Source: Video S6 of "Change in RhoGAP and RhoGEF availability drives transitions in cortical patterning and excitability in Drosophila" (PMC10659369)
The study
The authors change the levels of activators (RhoGEFs) and inhibitors (RhoGAPs) of the small GTPase RhoA in Drosophila egg chambers and early embryos, and film the actomyosin cortex live by confocal microscopy.

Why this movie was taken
It shows early embryos that overexpress both RhoGEF2 and C-GAP ("doubleOE"; 6b is the stronger of two RhoGEF2 insertions, 5 the weaker). Several clips of different embryos are joined. In the clip labelled RhoA, magenta is a GFP-tagged anillin Rho-binding domain reporting active RhoA; in the clip labelled F-actin, magenta is the GFP-tagged Utrophin actin-binding domain. Myosin is green in both. The text also lists myosin-only clips, including a doubleOE(5) embryo; whether and where these appear in this file is unsure. The printed clock appears to be hr:min:sec and belongs to each clip. Frame interval and scale bar length are not known.

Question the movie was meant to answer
How are myosin, active RhoA and F-actin distributed at the cortex of these embryos, and how do they change over time and relative to each other?

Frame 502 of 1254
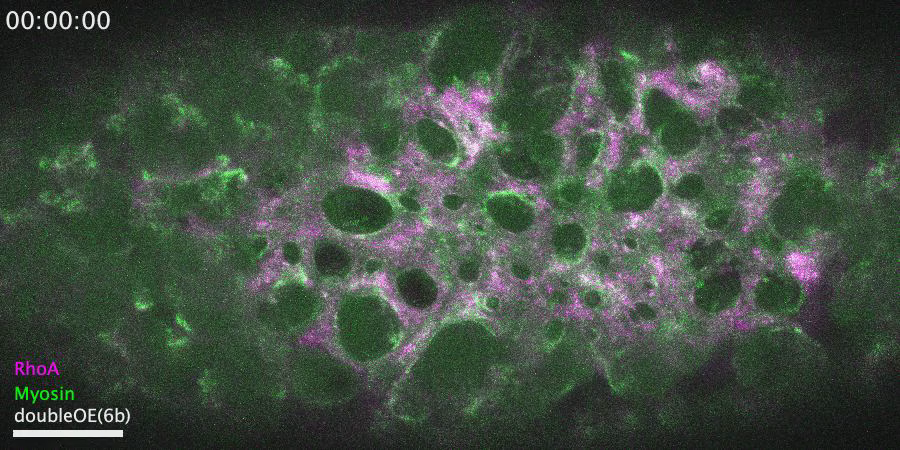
The *Drosophila* early embryo has an actomyosin cortex beneath its plasma membrane, and RhoA sets where that cortex contracts. RhoGEF2 loads RhoA with GTP. Active RhoA then turns on Rok, which activates myosin II, and the formin Dia, which builds actin filaments, while C-GAP promotes GTP hydrolysis and shuts RhoA off. In frog oocytes, co-expressing another GEF and GAP pair turns a quiet cortex into one filled with Rho waves (PMC9206115), so this clip can test whether active RhoA becomes patchy and dynamic here, and whether myosin follows it.

At this clip's time zero, the cortex is already strongly uneven. The anillin-domain reporter shows active RhoA in irregular patches within a meshwork, interrupted by rounded areas of very different sizes that lack it. Myosin overlaps some patches but also lines several rounded areas as arcs, and toward one end it forms clumps with little RhoA signal. One frame cannot give their order. The rounded areas hold only weak, diffuse myosin signal and may be gaps, or yolk and vesicles pressing against the cortex.

No regular cell array is visible, only rounded outlines of unequal size around the mesh. Wild-type cells in the same study form a regular array, whereas double-overexpressing cells are misshapen and some rip apart; the authors describe this clip as starting from failed cellularization. The mesh is therefore probably cortex left where cells did not form properly, although no membrane marker confirms it here.

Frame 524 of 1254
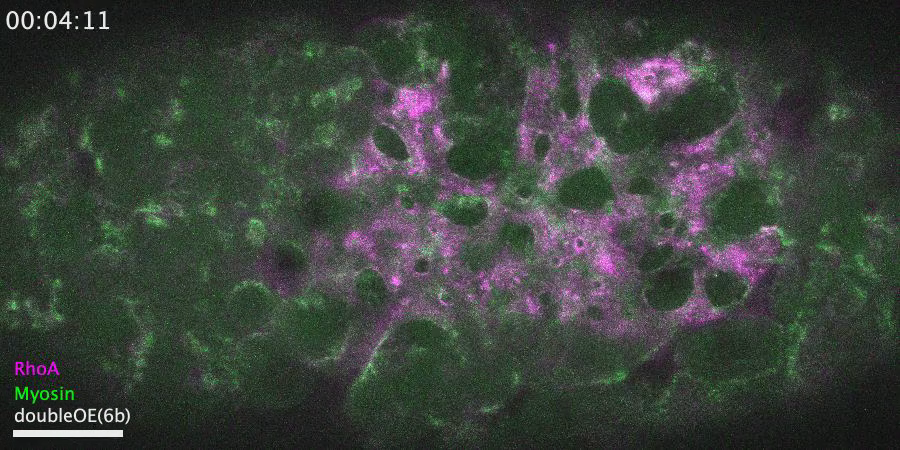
The cortex remodels within a persistent framework: active RhoA and myosin rearrange, while many rounded areas stay recognisable for four minutes and drift together with the mesh. That persistence argues against their being brief myosin-driven openings and fits lasting gaps or bodies beneath the cortex. Where two of them flank a RhoA patch near the embryo's margin, they now form one broad, curved area around it, so their borders can yield.

Myosin is more mobile here. Its arcs switch sides around the same rounded area in about a minute or less, probably reflecting local assembly and disassembly, though small focus shifts could contribute. By the end, myosin is weak across much of the central mesh, while RhoA patches remain strong; bleaching may exaggerate this. Myosin clumps continue to form and shift where little RhoA signal is seen, so the two stay poorly matched.

The RhoA-positive mesh also retreats from one side by more than the drift explains, through RhoA loss, contraction or tilting out of focus. No clear pulse or travelling wave emerges.

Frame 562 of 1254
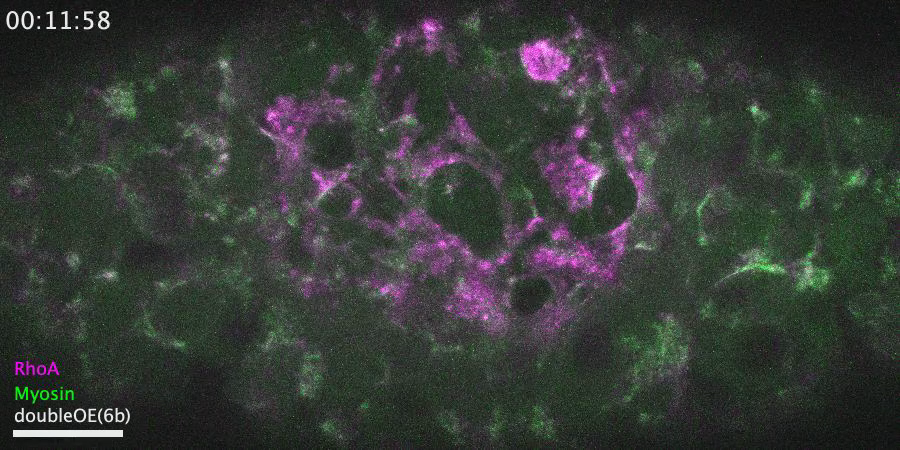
The RhoA-positive framework coarsens: bridges thin or break, spaces lacking active RhoA widen and join, and the remaining RhoA gathers in denser pieces. The patch near the embryo's margin becomes a compact, rounded island within its enlarged gap. For several minutes a narrow RhoA strip closes the inner side of this gap; in the last minute or so it gives way, leaving a second patch nearly cut off. A central rounded area also roughly doubles in size, mostly late.

This looks like a contractile sheet pulling apart at weak links, favouring gaps over solid yolk bodies, though fusing vesicles or changing depth could contribute. Faint myosin speckles repeatedly fill and leave neighbouring rounded areas at about the same time, suggesting either shared pulses or focus shifts.

Myosin lines the second patch's gap-facing edge, but its other arcs and clumps lie mostly outside the RhoA mesh. Local RhoA activity alone therefore does not predict where myosin collects.

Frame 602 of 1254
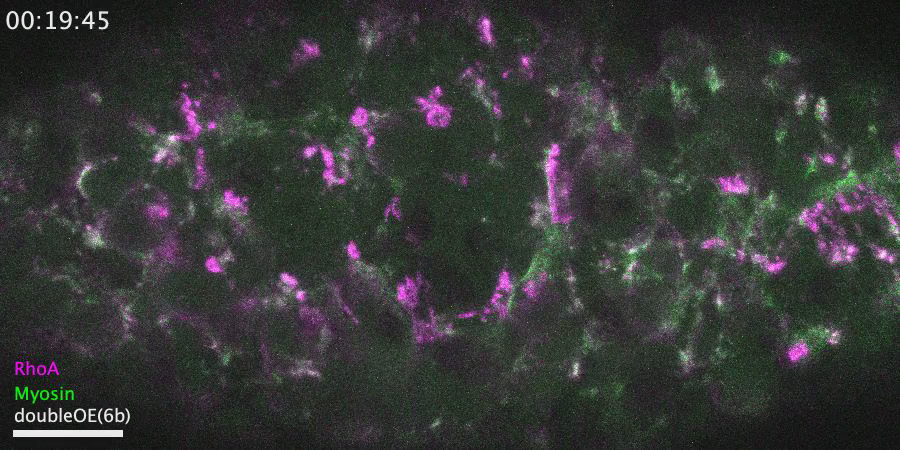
The RhoA-positive framework now breaks up. Its bridges are lost mainly over the first four minutes, and by about 18 minutes neighbouring spaces have joined into one broad central area with little active RhoA or myosin, edged by short RhoA bars and clumps. Such merging further disfavours solid yolk bodies as the cause of the spaces. The second patch rounds up and shrinks to a small, bright cluster, as expected if a torn contractile sheet recoils and condenses. Local RhoA shutdown by C-GAP or sinking out of focus could also remove signal.

The isolated clusters carry little myosin, whereas myosin runs along parts of the gap's rim, in places continuing from a RhoA bar. Perhaps the fragments keep active RhoA but cannot retain a myosin-bearing actin network.

From about 16 minutes, RhoA clusters also appear toward one end, where myosin was already present; by the end a myosin arc borders one group. RhoA is thus no longer confined to the central mesh, although drift or changing depth could have brought these clusters into view.

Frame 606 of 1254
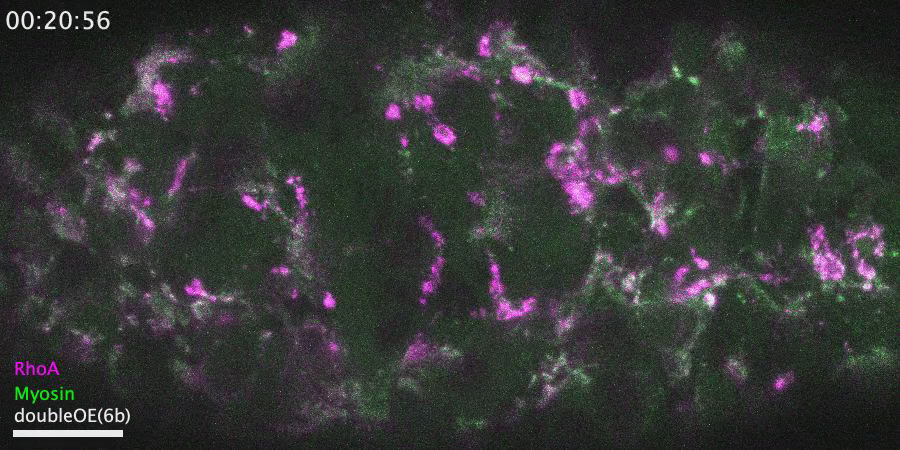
The cortical fragments keep condensing, and myosin turns over around them faster than the RhoA pieces change. Beside the central gap, the straight active-RhoA bar thickens within about 35 seconds and then curls into a lumpy cluster, while the myosin band continuing from it disappears. This fits a strip losing its anchorage and recoiling, although tilting out of focus could also shorten it.

Toward one end, the RhoA group tightens into a dense clump and a hook-like loop. The myosin arc bordering it vanishes by 20:20 as a diffuse myosin patch appears on its opposite side; that patch then largely fades. Myosin association is therefore brief, perhaps reflecting local network assembly and loss, while RhoA-rich structures persist.

RhoA strands now cross the broad central area, moving in from its rim or into focus, so its opening was not a steady, one-way expansion. Faint myosin also briefly surrounds an isolated RhoA cluster there, softening my earlier idea that such fragments cannot retain it.

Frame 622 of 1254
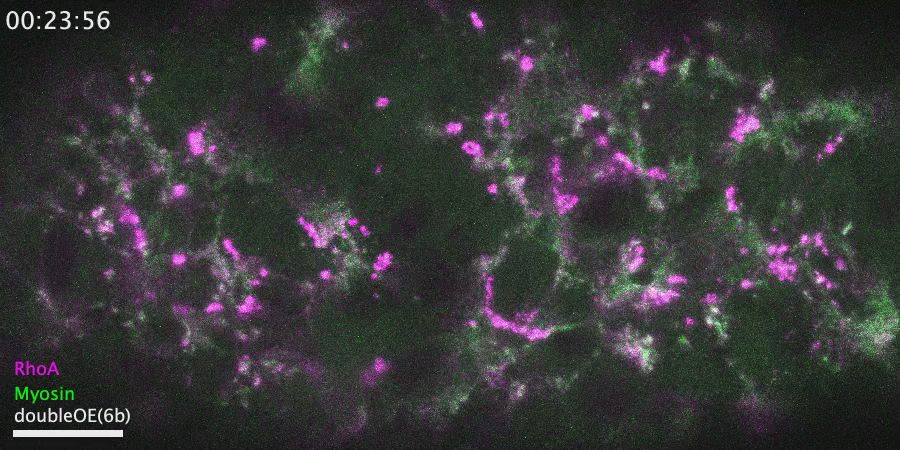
The fragmented cortex still transmits force: RhoA-rich pieces are repeatedly stretched and regathered as transient myosin strands link them. By 22:08, scattered active-RhoA clusters line up beside a myosin strand. At 22:44 this has become a long cable running from the curled piece beside the central gap toward the clump at one end. Within about 35 seconds the cable is broken, and the curled piece is compact again. It then stretches back into an arc with a myosin thread continuing from its tip. The large cluster on the other side similarly spreads into a branched strand, bunches up, then opens again.

This reversibility revises my picture of steady condensation. Probably brief myosin assembly pulls persistent RhoA clusters into line until a link fails or disassembles, although local RhoA reactivation or focus shifts could also draw and erase strands.

The clump and loop at the end split into smaller clusters, while the central area remains largely depleted. Remodelling is local and repeated, without a clear travelling wave or consistent RhoA–myosin order.

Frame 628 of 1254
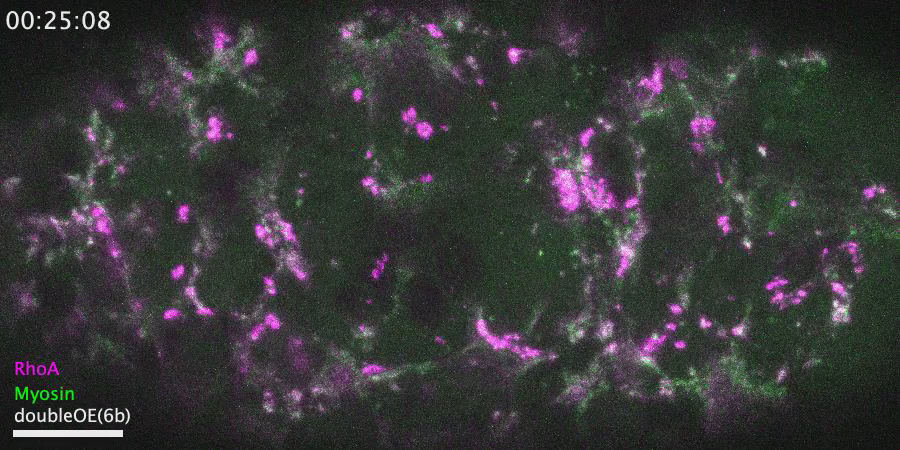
RhoA-rich fragments keep being tensioned and regathered, now most clearly on the side of the central gap where the large cluster had branched. At 24:32 a thin, straight strand of active RhoA spans from a dense cluster to a small one that sits where several myosin strands meet. By 25:08 the strand is gone, the small cluster lies closer, and RhoA fills two broad, dense patches. This is what a taut link would do if it contracted or lost its far anchor, probably the myosin junction, which has dispersed. Rapid RhoA activation could also have enlarged the patches, as could tilting into focus.

Myosin remains the briefer partner: a diffuse band crosses the depleted central area to a RhoA cluster at 24:32, then vanishes within about 36 seconds. The curled RhoA piece beside the gap only straightens and shortens, so not every fragment cycles together.

By the end, several mixed RhoA–myosin strands run across the embryo's long axis, suggesting locally aligned tension, though this may be transient.

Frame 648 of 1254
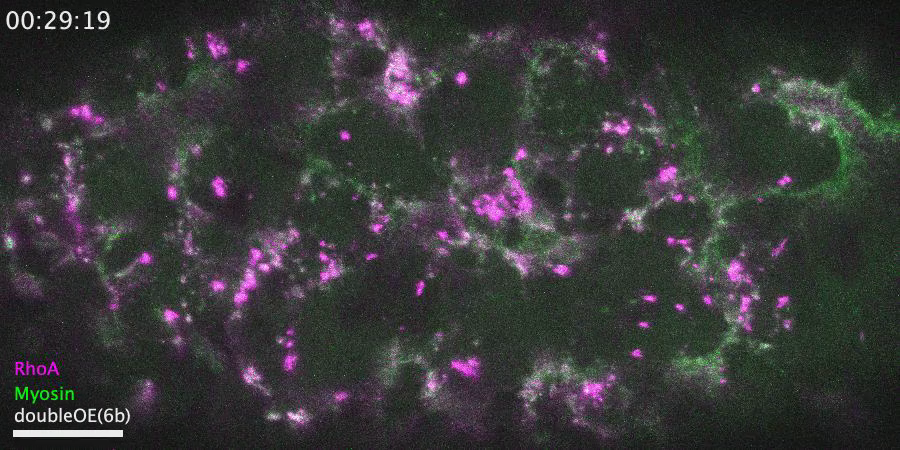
The cortex now behaves like two coupled networks with different lifetimes. Compact, strongly RhoA-positive clusters persist: the dense one bordering the central gap stays in one piece for four minutes while changing shape and moving toward the gap, partly with general drift. Around it, a finer mesh carrying both myosin and weaker active RhoA rearranges within about 36 seconds. It forms a taut-looking strand beside the cluster at 26:20, partly encircles a rounded space by 26:55, then forms a branched junction at 27:31.

The mixed mesh suggests that low or brief RhoA activity accompanies myosin assembly, whereas the dense clusters probably retain RhoA or reporter without matching contractile output. Focus changes could exaggerate the turnover.

The earlier alignment across the embryo was transient: by 29:19 the mesh outlines rounded spaces in many directions and covers part of the formerly depleted centre. At one end, a broad myosin arc reappears with little RhoA, so their mismatch persists.

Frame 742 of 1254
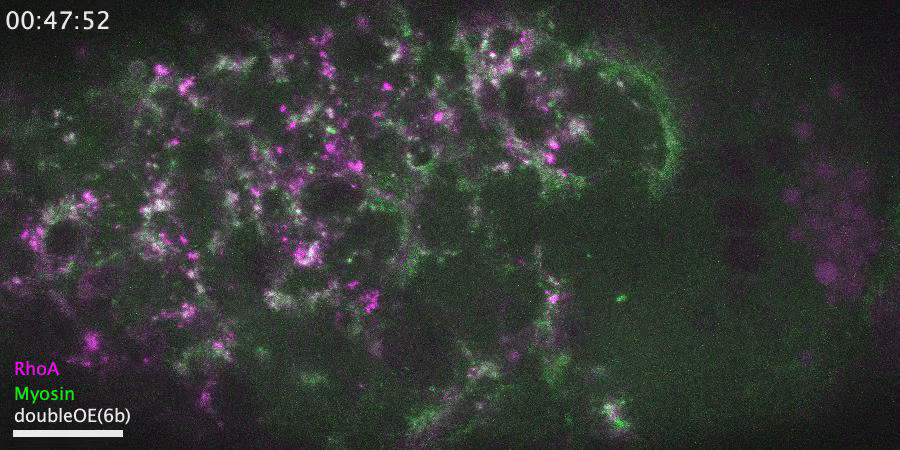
The cortex now sends out successive myosin fronts from the edge of the mesh toward one end of the embryo. One arc forms beside the mesh at about 41:17, widens as it moves outward and reaches the margin by about 44 minutes. A second forms at about 44:17 and reaches it by 47:16, when a third is already forming. They carry much less RhoA reporter than the mesh, and the cortex behind each one clears of myosin. Fronts launched about three minutes apart suggest an excitable cortex, in which RhoA activation spreads locally and is then shut off. Myosin arcs also sweep off this end from about 29 minutes, but less regularly.

Meanwhile the mesh itself withdraws the opposite way, leaving this end largely depleted. Dim, rounded bodies enter view here and shift slowly in the direction of the mesh, against the fronts. Drift or contraction may move bodies and mesh, but neither can carry the fronts outward. Similar bodies also glow in embryos filmed without the RhoA reporter, so they are probably autofluorescent yolk.

Toward the other end, the network becomes finer and more crowded. The dense central RhoA cluster remains recognisable to about 35 to 40 minutes, then appears to spread and fragment; by 47:52 small RhoA foci mix with myosin around rounded spaces. That tempers my two-lifetime idea: dense clusters outlast myosin structures but are not permanent.

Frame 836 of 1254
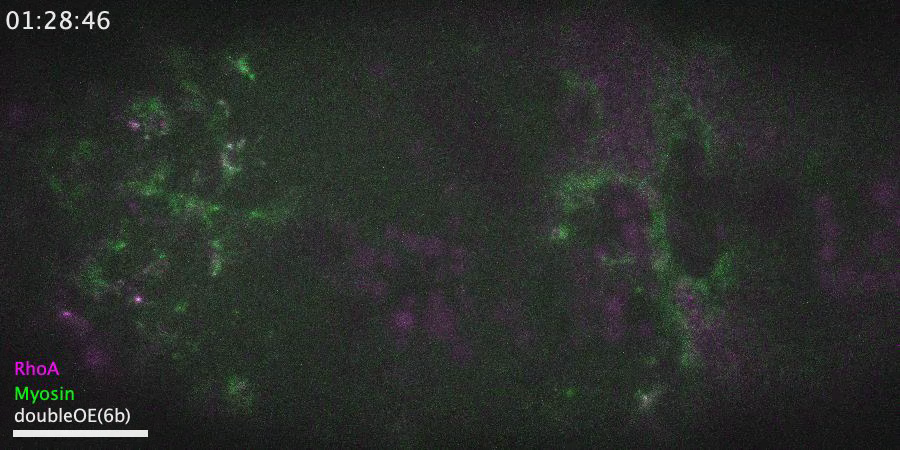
Myosin fronts keep leaving the mesh for the emptied end, while the crowded RhoA–myosin mesh itself retreats the other way over 12 minutes to scattered active-RhoA foci with little myosin. One front runs from the mesh edge at about 47:52 to the far side by about 51 minutes. The next straightens into a transverse band by 52:04 and travels about half a scale-bar length per minute until about 56 minutes. New fronts form behind it, two in parallel by 57:27. Yolk-like bodies move toward the mesh meanwhile, so the fronts must travel by assembly ahead and loss behind rather than by drift.

Diffuse RhoA reporter is stronger on the side each band is moving toward, so RhoA activation probably leads and myosin follows. Some of this signal may be yolk glow, since the bodies lie ahead of the bands.

A RhoA cluster at the embryo's margin barely moves late in the mesh's retreat, so drift alone is unlikely to explain it; contraction, disassembly and focus change could all contribute. As the long-lived front reaches the emptied end, a bright RhoA–myosin cluster appears there.

After an unseen 25 minutes, with a changed scale but a continuing clock, probably the same embryo, little bright RhoA remains. A transverse band still travels from mid-embryo toward the yolk-rich end between 1:26 and 1:28:46, then branches.

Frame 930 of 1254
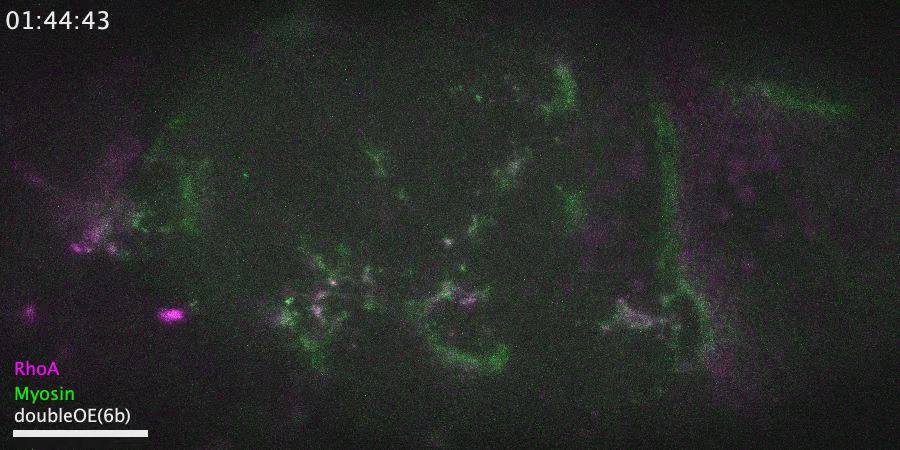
The cortex now runs a regular train of actomyosin waves. Myosin fronts arise near mid-embryo and spread both ways, one side crossing the yolk-rich half as a transverse band at about 0.8 scale-bar lengths per minute. A band passes the same place in that half at about 1:32:16, 1:36:16, 1:40:16 and 1:44:16, so the cortex recovers and fires again every four minutes. This is the travelling wave that was missing from the early mesh.

Diffuse active RhoA forms a fringe on the advancing side of each band, so RhoA is switched on just ahead of myosin, by an estimated few seconds at this speed. That is what fast activation followed by delayed inhibition should produce. Static yolk glow does not explain the fringe, because it stays when the steady background is discounted. Yolk-like bodies sway as bands pass but do not travel with them, which argues against bulk flow.

At 1:40:44 two fronts converge toward the end of the yolk-rich half. By 1:41:14 they enclose a RhoA-filled triangle, and within another minute both have vanished without crossing. Mutual extinction fits an excitable medium, in which each front leaves inactive cortex behind it.

RhoA and myosin also overlap in small foci behind the bands. A compact RhoA-rich spot persists with little myosin from about 1:29, and a RhoA patch joins it late, so some reporter-rich structures remain outside this cycle.

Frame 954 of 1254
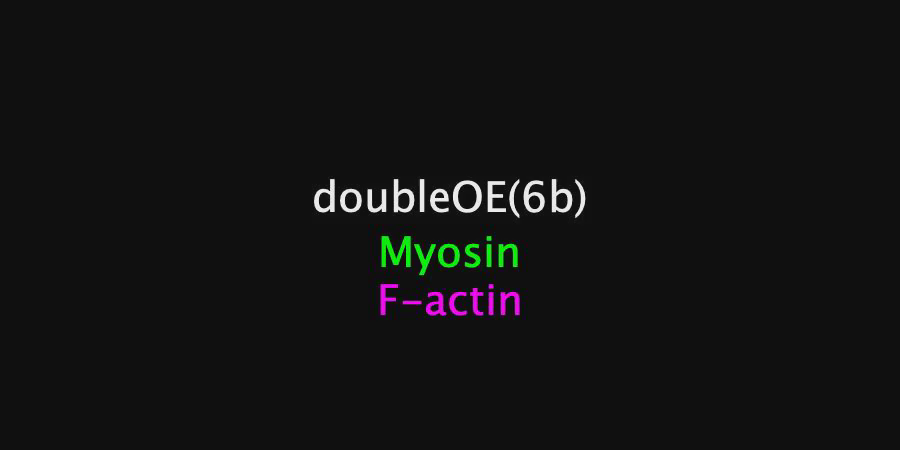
The cortex is now behaving like an excitable sheet, in which active RhoA recruits myosin at the edge of spreading fronts and the area behind them clears. Most of the central cortex is quiet by 1:45:43. By 1:46:43 myosin forms a small ring on a new transverse band, about three minutes after the previous band stood there, slightly sooner than the earlier four. Over the next minute the ring widens and opens into two strands, one moving each way, while a second, arc-shaped front expands from near the margin. The arc and the nearer strand meet by 1:47:43 in a branched junction filled with RhoA reporter, which has become an elongated double strand by 1:48:12; the clip ends before it can be seen whether they extinguish each other.

The yolk-like bodies shift together by only about a fifth of a scale bar as the ring first widens, so drift cannot explain strands separating in opposite directions, though contractile recoil could also open a ring.

The diffuse RhoA signal again lies on the side the band is moving toward, most clearly at 1:47:43 and 1:48:12, so RhoA activation probably leads myosin here. The compact RhoA-rich spot persists outside these fronts. The clip then ends, and the next one replaces the RhoA reporter with F-actin.

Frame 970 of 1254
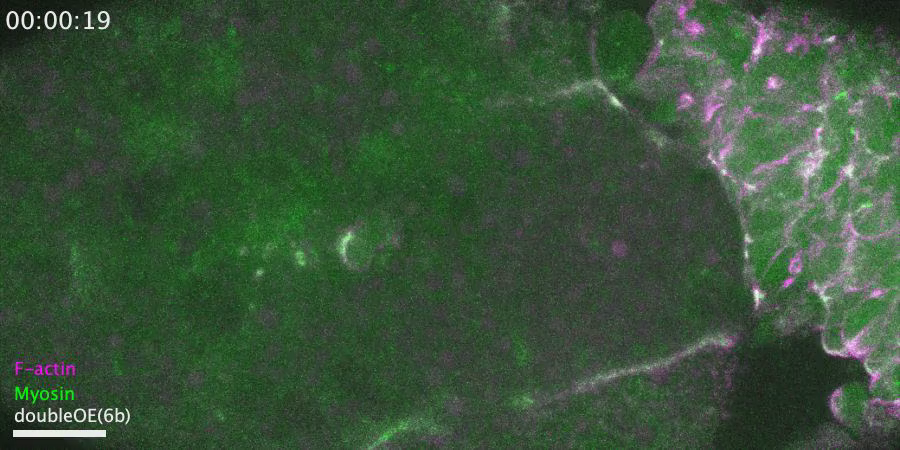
In this new embryo, the surface is already split into two regions at 19 seconds. One end is filled with rounded and angular compartments, each with cytoplasm rich in diffuse myosin and an F-actin-rich border. These are probably remnant cells: in the doubleOE(5) clip the authors describe remnant cells beside a wave-bearing cortex. The rest is a broad, continuous surface with diffuse myosin and a few isolated strands, probably the cortex left where cells failed to form. No membrane marker confirms either identity.

The cells meet this cortex along a smooth, curved rim studded with foci of F-actin and myosin, and a gap without signal opens beside them, so the two may be separating. Long strands containing both proteins extend from near the rim across the continuous cortex. They could be load-bearing cables linking the two parts or actomyosin fronts caught in passing; one time point cannot say.

Among the cells, myosin overlaps F-actin at many borders and junctions, whereas several compact F-actin clumps and small rings carry little myosin. Filaments alone therefore do not predict where myosin collects, much as active RhoA did not. Away from the cells, a small crescent of both proteins edges a rounded area, perhaps a local assembly site.

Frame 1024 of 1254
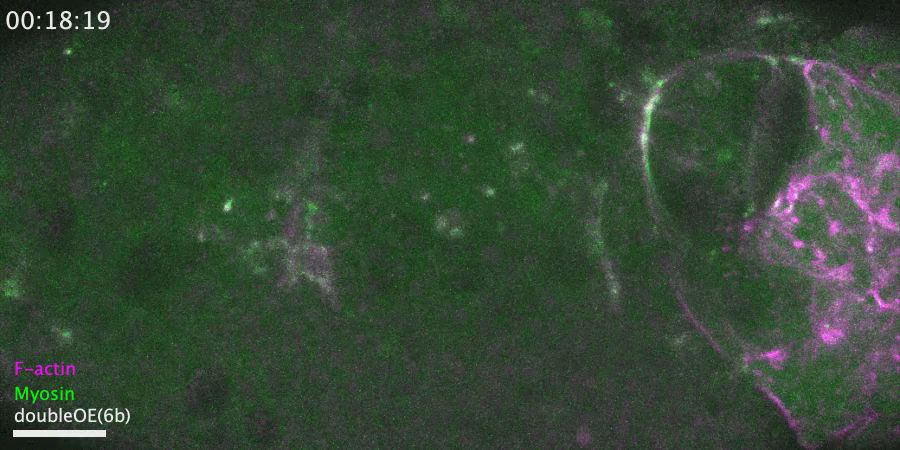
The continuous cortex already carries brief actomyosin fronts. The long strands near the rim are gone by 3:19, and transverse strands then pass the region between the cells and the crescent at about 9:19, 13:19 and 17:19, roughly every four minutes, each replaced or displaced within a minute. The early strands were therefore probably fronts rather than lasting cables. A strand seen at 17:19 is followed a minute later by a diffuse, F-actin-rich patch at the crescent's site, so that patch may mark a front arriving rather than assembly confined to one place.

Among the probable remnant cells, F-actin persists while myosin-rich junctions become scarce and the F-actin borders coarsen into clumps and loops. Bleaching alone is unlikely to explain this, because a bright myosin arc stands nearby at 18:19.

That arc borders a large rounded compartment lined with F-actin, which has grown beside the cells. A second, smaller compartment next to it remains distinguishable at 16 minutes, so the two have not simply merged. Rim tension could round them, although they may be swollen cells, blebs or infoldings cut at one depth. The cell mass recedes beside the large compartment but spreads into the dark gap on its other side, so I see no simple contraction toward that end.

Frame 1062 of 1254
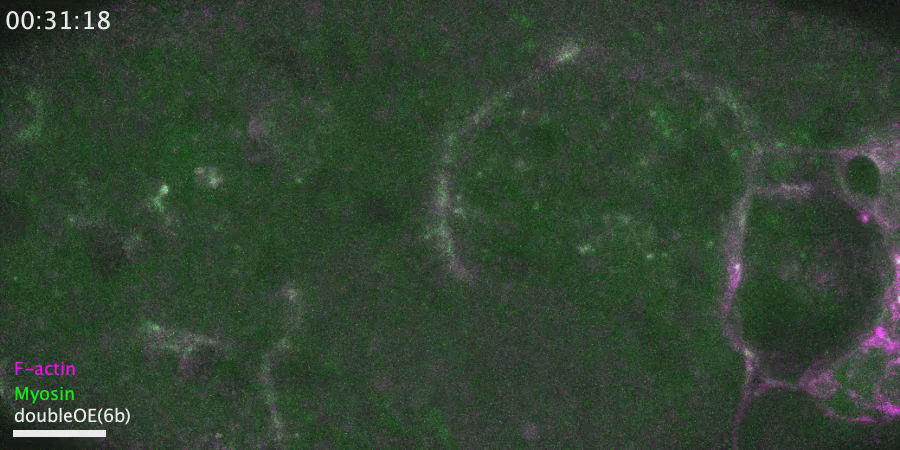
The continuous cortex now sends successive actomyosin fronts away from the cells. One transverse strand leaves the rounded compartment's rim at about 18:19 and can be followed minute by minute to beyond the crescent's former site at 22:18, at nearly one scale-bar length per minute. A new strand leaves the rim then and repeats the journey, and others follow, so fronts pass mid-way about every three and a half to four minutes. Small ring-like bodies along the path are overtaken rather than carried, favouring assembly at the leading side and disassembly behind over bulk flow.

Myosin and F-actin peak together across each strand, so neither visibly leads. RhoA in the earlier clip led myosin, which suggests that actin and myosin respond to the same active-RhoA front with similar delays, although the two were filmed in different embryos. Repeated arrivals at the crescent's former site mean that it is revisited by fronts rather than being a fixed assembly site.

The rounded compartment does not keep expanding: it rounds up, then becomes angular as smaller compartments press into its corner. Its outer wall loses bright myosin but keeps F-actin, while the cell mass recedes toward the end. Foam-like tension balance probably shapes these walls, though changing depth could contribute.

